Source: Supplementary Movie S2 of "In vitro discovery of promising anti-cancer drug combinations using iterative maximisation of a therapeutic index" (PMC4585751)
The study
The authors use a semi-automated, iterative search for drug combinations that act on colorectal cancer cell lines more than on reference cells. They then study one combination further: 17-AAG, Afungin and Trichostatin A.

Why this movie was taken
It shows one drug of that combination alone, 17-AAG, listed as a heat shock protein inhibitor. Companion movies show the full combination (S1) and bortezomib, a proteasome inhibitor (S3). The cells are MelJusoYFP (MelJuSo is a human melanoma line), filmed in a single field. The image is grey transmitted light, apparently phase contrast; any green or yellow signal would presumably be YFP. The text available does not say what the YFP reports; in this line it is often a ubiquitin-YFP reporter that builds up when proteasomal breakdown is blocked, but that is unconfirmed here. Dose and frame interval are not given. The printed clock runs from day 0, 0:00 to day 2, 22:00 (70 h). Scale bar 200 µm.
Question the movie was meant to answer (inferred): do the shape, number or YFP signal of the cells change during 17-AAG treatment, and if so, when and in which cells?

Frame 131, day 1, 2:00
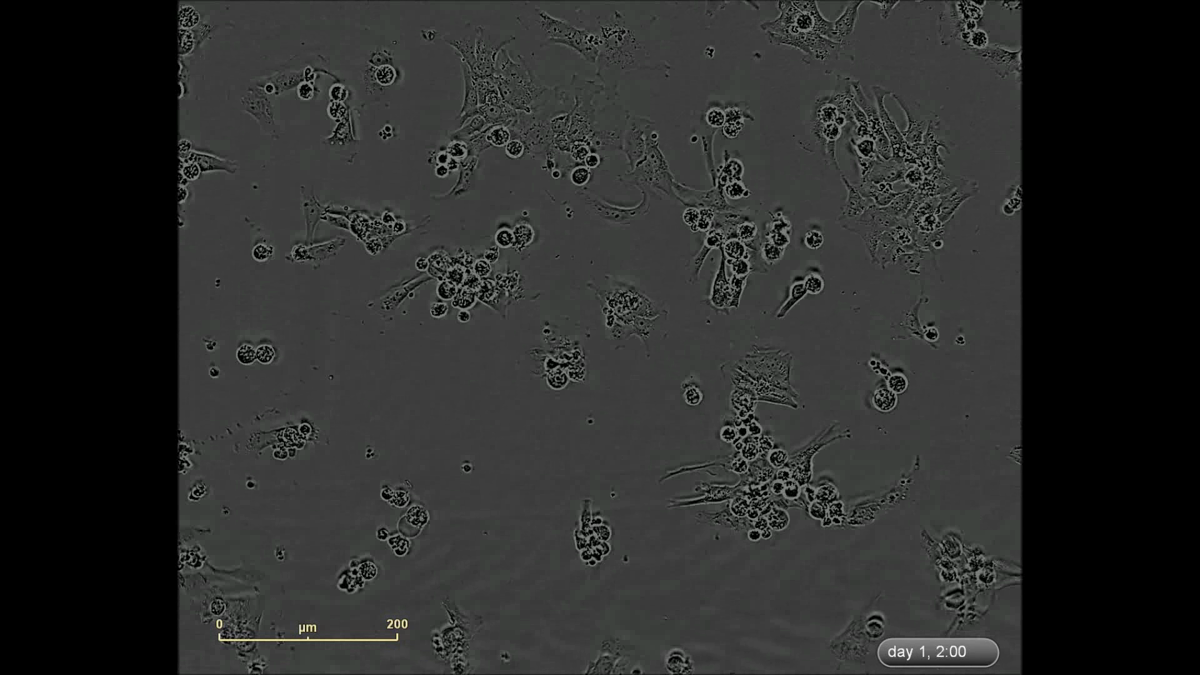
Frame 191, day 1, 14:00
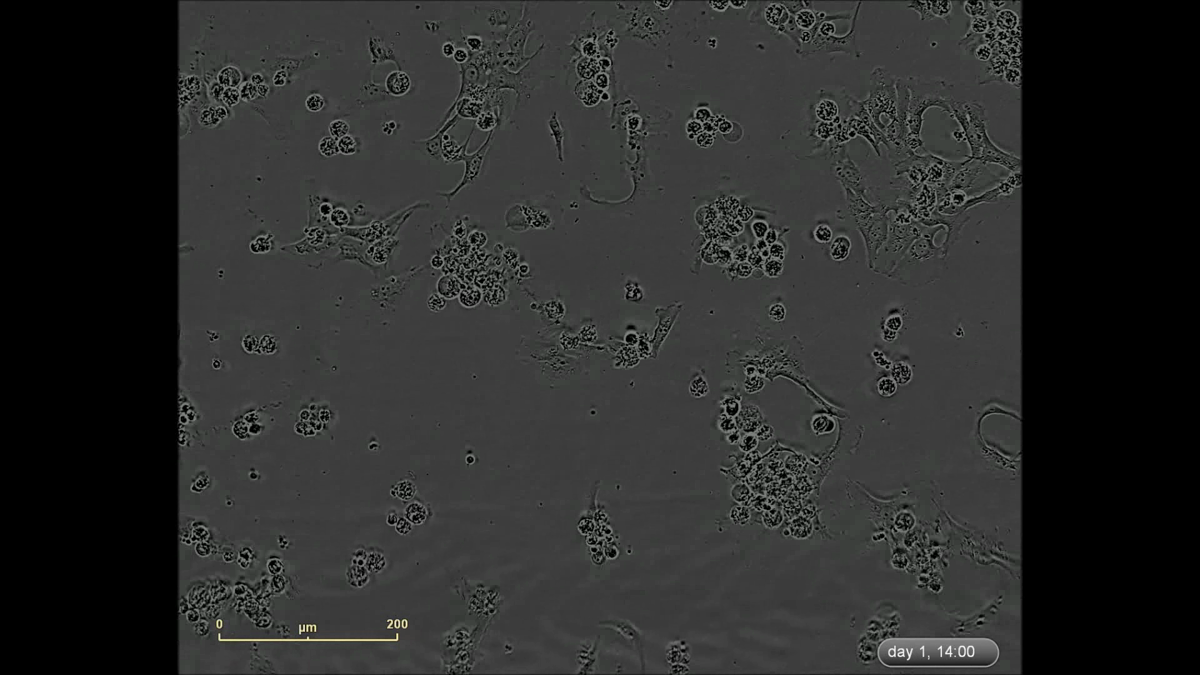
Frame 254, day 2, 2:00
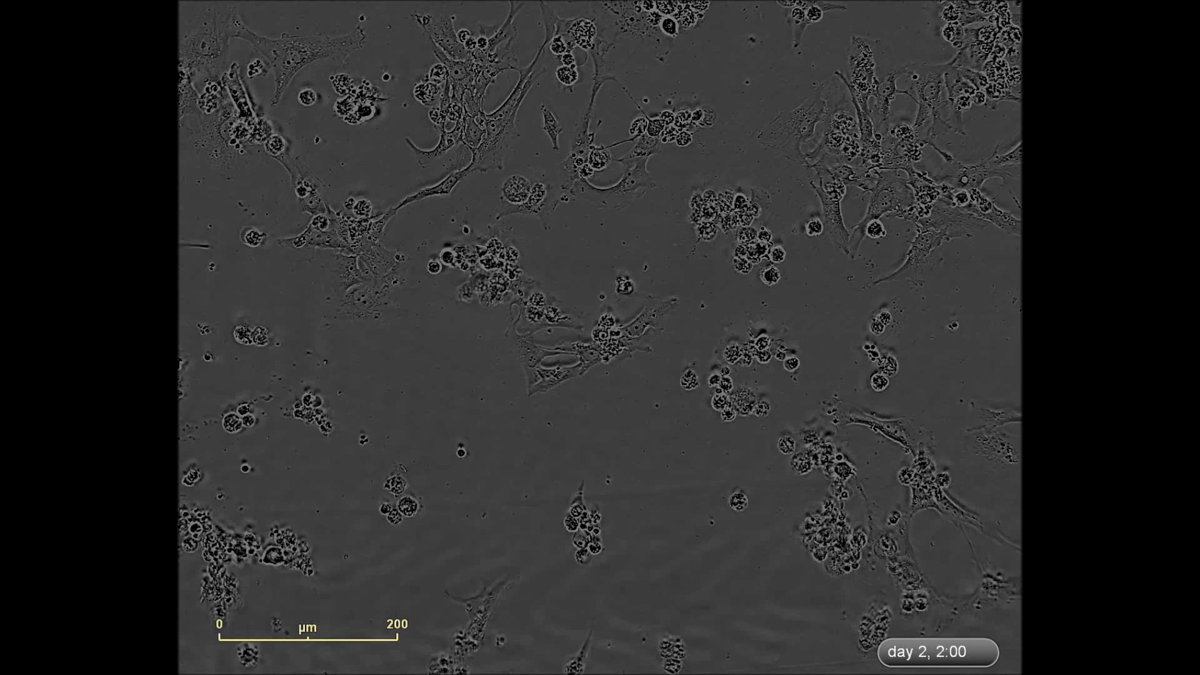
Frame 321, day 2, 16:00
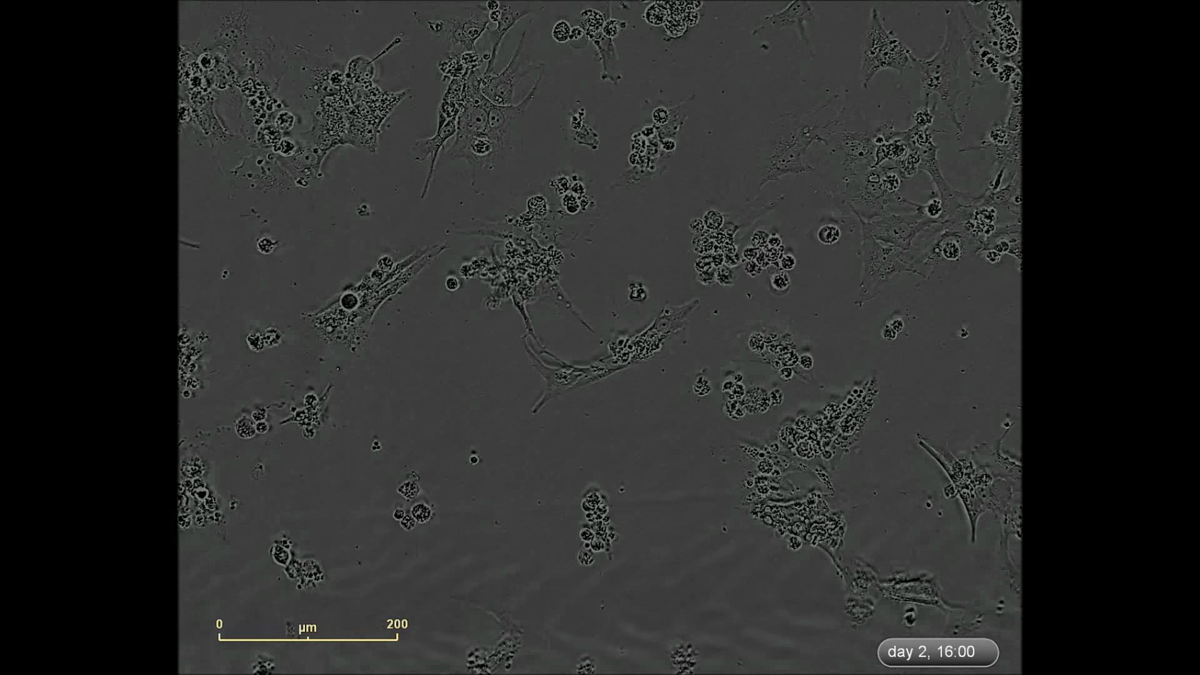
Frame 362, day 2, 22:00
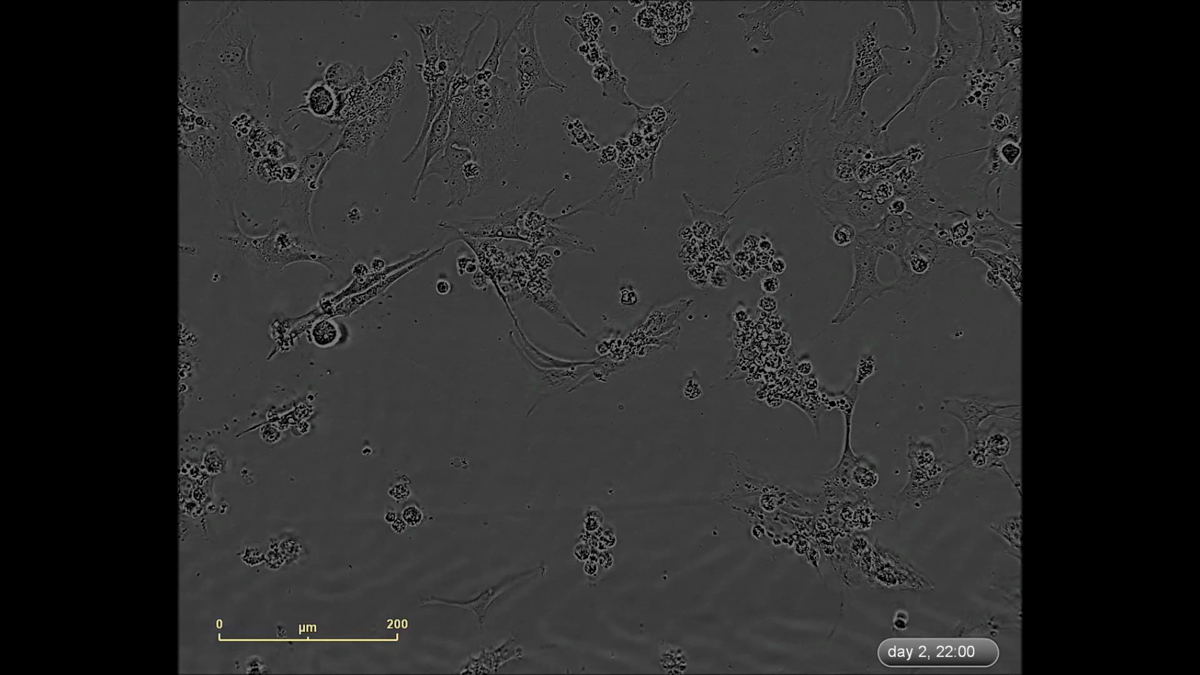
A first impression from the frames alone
Adherent survivors collect stationary rounded cells one after another and pack them into one mass. Seen: the right-hand rounded group (two spheres and a short bead chain) stays almost in place from about 24 h to 58 h. A flat cell reaches it at 60 h, and by 62 h the larger bodies are within or against the spread mass. The small pair left above stays until 66 h, is touched by a thin process at 68 h, and by 70 h a rounded body sits on a stalk closer to the mass. The arc of spheres is swept into the same mass between 66 and 70 h. The isolated pair and a lone body at left are gathered in the same period. Established: non-professional cells can clear dead neighbours, and contact by protrusion can drag attached bodies. Inference: surviving melanoma cells under 17-AAG may act as scavengers, by traction or engulfment. This would remove corpses from counts and could feed the survivors. Chance contact by motile, sticky cells is the simpler alternative.

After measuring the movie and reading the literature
Crawling melanoma cells drag away still, round neighbours
In one field of melanoma cells treated with the drug 17-AAG, 10 of 12 round bodies that a crawling cell touched were then moved, and none of 5 untouched ones were, but they were not packed into one heap and whether they were dead or swallowed is unknown.

Three things the proposal needs cannot be tested in this movie: that the round bodies are dead, that they are swallowed, and that 17-AAG is responsible. A fourth, packing into one mass, was measured and came out against it. What remains is a narrower result: in this field, still, round bodies leave their place after a crawling cell touches them.

The movie holds 36 images, 2 h apart, with stage jumps of up to 48 pixels, which I removed first. Of 17 bodies or groups followed by hand, 10 of 12 that were touched moved and 0 of 5 untouched ones did. Scoring was not blinded, some bodies are neighbours, and four of the ten are weaker cases. The clearest four had sat within a pixel or so for 6-24 h. One pair, still from 44 to 68 h, was approached by a beaded process and was gone at 70 h; a granular body then sat on the process tip about 40 um away. Two touched or adjacent bodies did not move, and one pair was turning before contact, so not all cargo is inert.

An automatic count gives 11 of 211 body-intervals lost with 17-AAG, about 9 of them beside a moving adherent cell, and 3 of 647 with bortezomib, none a pick-up. The combination gives 3 of 181, one a clear pick-up, and is not statistically separable from either. My automatic contact score is only approximate: it also tracks losses in the bortezomib movie, where no cell crawls, and it scored two visible pick-ups low.

There is no single final mass. The large clump splits, the arc of spheres leaves with the upper part, clump size does not grow, and one hauled group was left parked. 'Carry and sometimes drop' fits better than 'collect and pack'.

Traction after chance contact is the favoured cause, by inference; force, capture and uptake were not seen directly, and no motility model was run. Self-movement of some rounded cells remains possible.

The source paper reports only fluorescence for these movies and shows them in no figure; Fig 3, on patient cells, was read by caption only. The nearest opened paper shows melanoma cells pulling living aggregates together in 3D; others show engulfment of neighbours. What is left as new is modest: drug-treated melanoma cells in 2D towing motionless, dead-looking neighbours. The practical warning is that a corpse-like body late in such an assay need not lie where it died.

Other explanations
1. Stage jumps or medium disturbance: about 2%; after registration untouched neighbours shift 0-1 px while touched bodies leave.
2. Rounded cells respread and crawl in themselves: about 10-15% for the main events. L, M, P and B show no spreading beforehand, but capture falls between images; A and mixed clusters may contain living cells.
3. Lysis mistaken for collection: true for R and for S3 losses; does not explain L or P, which are seen carried.
4. Chance collision v directed search: both compatible with transport. Chance is simpler and favoured (about 80%); not tested against a random-motility model.
5. Engulfment by non-professional phagocytosis: cannot be separated from surface carriage in these images.
6. Coalescence of living cells by pulling cells: similar mechanics; only a viability marker would decide.

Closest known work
Nearest: PMC5338862 (passages opened). Melanoma cells in 3D Matrigel; a facilitator cell sends a process, attaches, contracts and pulls a small aggregate into a larger one. Same: melanoma, pulling by a process. Left as new: 2D, drug-treated, motionless dead-looking cargo, and cargo that can be left behind (1 group seen, F).
PMC4366230 (passages opened): facilitator and probe cells in several tumour lines; living aggregates.
PMC10483614 (passages opened): spheroids draw together by actin protrusions and myosin II; living, 3D.
PMC9632905 (passages opened): chemotherapy-induced senescent tumour cells engulf neighbours, possibly dead ones; uptake rather than carriage in the passages read.
PMC6695441 (passages opened): normal cells of 21 lines engulf heat-killed cells; cites the same for cancer cells; end-point uptake.
PMC12528690 (passages opened): apoptotic cells leave adherent specks at the death site; may explain specks where L sat (inference).
PMC7614509 (abstract only): macrophage processes catch dead fragments by a 'lazy' search.
No closer paper found in titles and abstracts of open papers.

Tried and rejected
Whole-frame phase correlation returned zero shift, dominated by the overlay; replaced. Merging into fewer, larger masses: measured, came out against. Ring change as an automatic contact score: approximate only; ring-linked losses also occur in S3 (2/26 v 1/621) and S1 (3/47 v 0/134), and P and B scored low. YFP as a label: green excess in S2 0-0.09, v up to ~10 in S3 on the same measure, so no help. Not run: a random-motility model, blinded contact scoring. Not possible: viability, uptake, an untreated control.

